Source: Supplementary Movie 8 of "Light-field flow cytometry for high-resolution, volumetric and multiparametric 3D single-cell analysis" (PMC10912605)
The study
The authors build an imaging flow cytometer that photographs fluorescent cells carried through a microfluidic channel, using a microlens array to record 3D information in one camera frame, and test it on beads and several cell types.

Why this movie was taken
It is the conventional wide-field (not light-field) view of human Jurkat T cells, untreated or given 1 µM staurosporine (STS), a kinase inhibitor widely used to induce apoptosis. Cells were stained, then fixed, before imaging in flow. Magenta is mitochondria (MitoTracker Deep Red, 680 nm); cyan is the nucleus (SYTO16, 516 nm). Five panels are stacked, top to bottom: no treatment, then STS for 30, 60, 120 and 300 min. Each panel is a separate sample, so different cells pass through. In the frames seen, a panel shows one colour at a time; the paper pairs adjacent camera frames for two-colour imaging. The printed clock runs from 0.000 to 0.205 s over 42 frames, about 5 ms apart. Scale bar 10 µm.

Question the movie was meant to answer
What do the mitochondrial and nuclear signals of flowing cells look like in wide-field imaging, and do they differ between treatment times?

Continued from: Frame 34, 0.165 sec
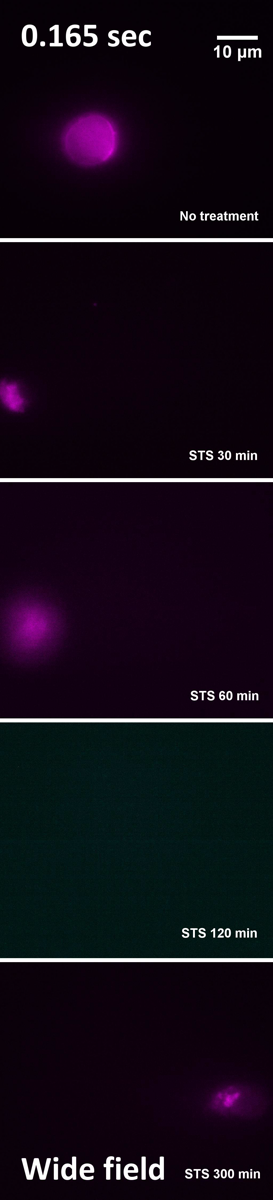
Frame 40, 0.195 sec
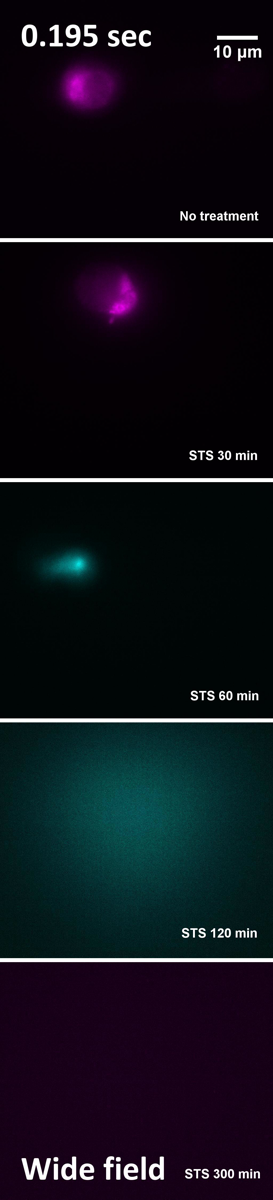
The 300 min sample now shows the end stage most clearly: a cell whose nucleus has broken into a tight cluster of many roughly 1 µm globules, about 8 µm across overall. MitoTracker views before and after, at flow spacing, have nearly the same knobbly triangular outline, so this is probably a cell dividing into apoptotic bodies that still carry mitochondria or retained dye. A later pair of tiny SYTO16 specks has no MitoTracker where flow should carry it, which fits shed nuclear fragments or debris.

Two successive 30 min cells differ sharply. One has a nucleus only 5–6 µm wide with dense chromatin patches around dark gaps, following a small, well-stained mitochondrial clump. The next has a whole nucleus about 13 by 11 µm, with smooth MitoTracker over it and a thick mitochondrial crescent. An untreated cell has a similarly smooth fill and intact nucleus, so fill remains ambiguous.

At 60 min, a compact SYTO16 spot with a dimmer tail could be condensed chromatin or a fragment. A faint 120 min body lacks MitoTracker, suggesting a remnant.

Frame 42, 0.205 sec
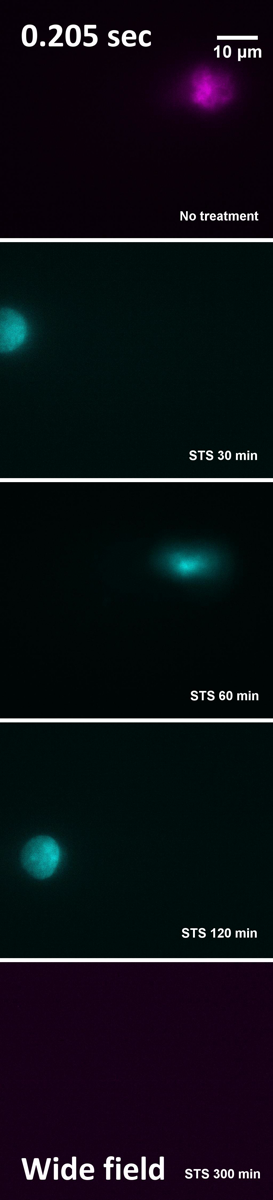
An untreated cell shows how much a MitoTracker pattern depends on view. Its dye was mostly a smooth fill with one bright side; 10 ms and about 30 µm downstream it is clumpy across a 12 µm profile. SYTO16 in between shows a whole, 9 µm nucleus with one brighter central spot. A fixed cell cannot regather lost dye, so rotation or focus probably produced the fill, further weakening smooth signal as evidence of lost potential.

The 60 min object I thought might be a fragment now looks more like a cell: MitoTracker lies between two SYTO16 views at flow-like spacing. Its compact bright spot persists within a wider haze, suggesting condensed chromatin or a closely attached second body.

The 30 min crescent cell keeps its whole nucleus. A new 120 min nucleus is round, mottled and 10–11 µm wide, so two hours of drug has not visibly condensed every nucleus. No 300 min cell passes.

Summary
Jurkat T cells pack mitochondria into thin cytoplasm around a large nucleus. Membrane potential helps load MitoTracker, and SYTO16 shows chromatin. In other work, staurosporine triggers mitochondrial permeabilisation and caspase activation, condensing and breaking the nucleus; at 1 µM it releases cytochrome c in Jurkat cells by 90 min [PMC5349237]. These cells were fixed, so each is a snapshot of its treatment time; changes within the clock reflect flow, rotation or focus.

Untreated nuclei stayed whole and mottled, about 9–11 µm wide (0.085, 0.125 s), with mitochondria rimming, polarised or overlying them. At 30 min, most nuclei were whole, but about five of fifteen were small, condensed, knobbed or broken (0.020–0.030, 0.050, 0.060, 0.090–0.110, 0.170 s). The 60 min cells were mostly blurred; one sharp cell looked nearly untreated (0.055 s), while a granular, clustered nucleus travelled with a second body (0.145–0.160 s). At 120 min, some cells had small, condensed or fragmented nuclei yet clumped, stained mitochondria (0.025–0.045, 0.075–0.095 s), while others were intact (0.000–0.020, 0.155, 0.205 s). At 300 min, bent chromatin (0.150–0.160 s) and a cluster of globules (0.180 s) coexisted with whole nuclei (0.075, 0.130 s).

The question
Partly. Wide-field views show mottled nuclei with granular, rimmed or hazy mitochondria. The clearest difference is nuclear: the treated samples, including 30 min, contain compact or fragmented nuclei (0.030, 0.085, 0.095, 0.110, 0.180 s) that I did not see in untreated cells of this movie. At 30 and 120 min the abnormal nuclei measured about 4–6 µm at half brightness, against roughly 7–11 µm untreated. No steady progression with time is shown, because abnormal cells occur at 30 min and intact ones at 120 and 300 min. Mitochondrial differences are unresolved: smooth MitoTracker occurs in untreated cells (0.090, 0.140 s), and one 30 min cell went from a dim to an evenly filled interior within 10 ms (0.115, 0.125 s), which only a changed view or focus can explain. Blur hides much of the 60 and 300 min samples (0.040, 0.120 s), and display contrast was set separately for each panel and frame, so brightness cannot be compared directly. Few cells, probable splices and inferred dye pairing prevent quantification.

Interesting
First, fragmented or condensed nuclei accompany well-stained mitochondria at 120 min (0.025–0.045, 0.075–0.095 s). Potential may outlast nuclear breakdown, or dye may bind without it. Co-occurrence is fairly certain; its cause is not. Live TMRM with a caspase reporter, using FCCP as a depolarised control, would separate these.

Second, cells given the same exposure differ widely: 30 min cells already look apoptotic while some 300 min nuclei remain whole. Variable levels of BCL-2 proteins or cell-cycle stage could set the delay, or early cases could be spontaneous death. The study's companion light-field volumes favour some spontaneous death, since one untreated cell there appears to have SYTO16 in separate compact pieces, although reconstruction could exaggerate this. Heterogeneity is clear, its source unknown. Time-lapse of single cells with a vehicle control and caspase-3 reporter would test this.

Third, one 300 min cell concentrates chromatin in a bent band (0.150–0.160 s), resembling peripheral condensation before breakup. I am moderately confident, as an edge-on or deformed nucleus could mimic it. Confocal stacks with lamin and cleaved caspase-3 staining, with and without a caspase inhibitor, would show whether it is an apoptotic stage.

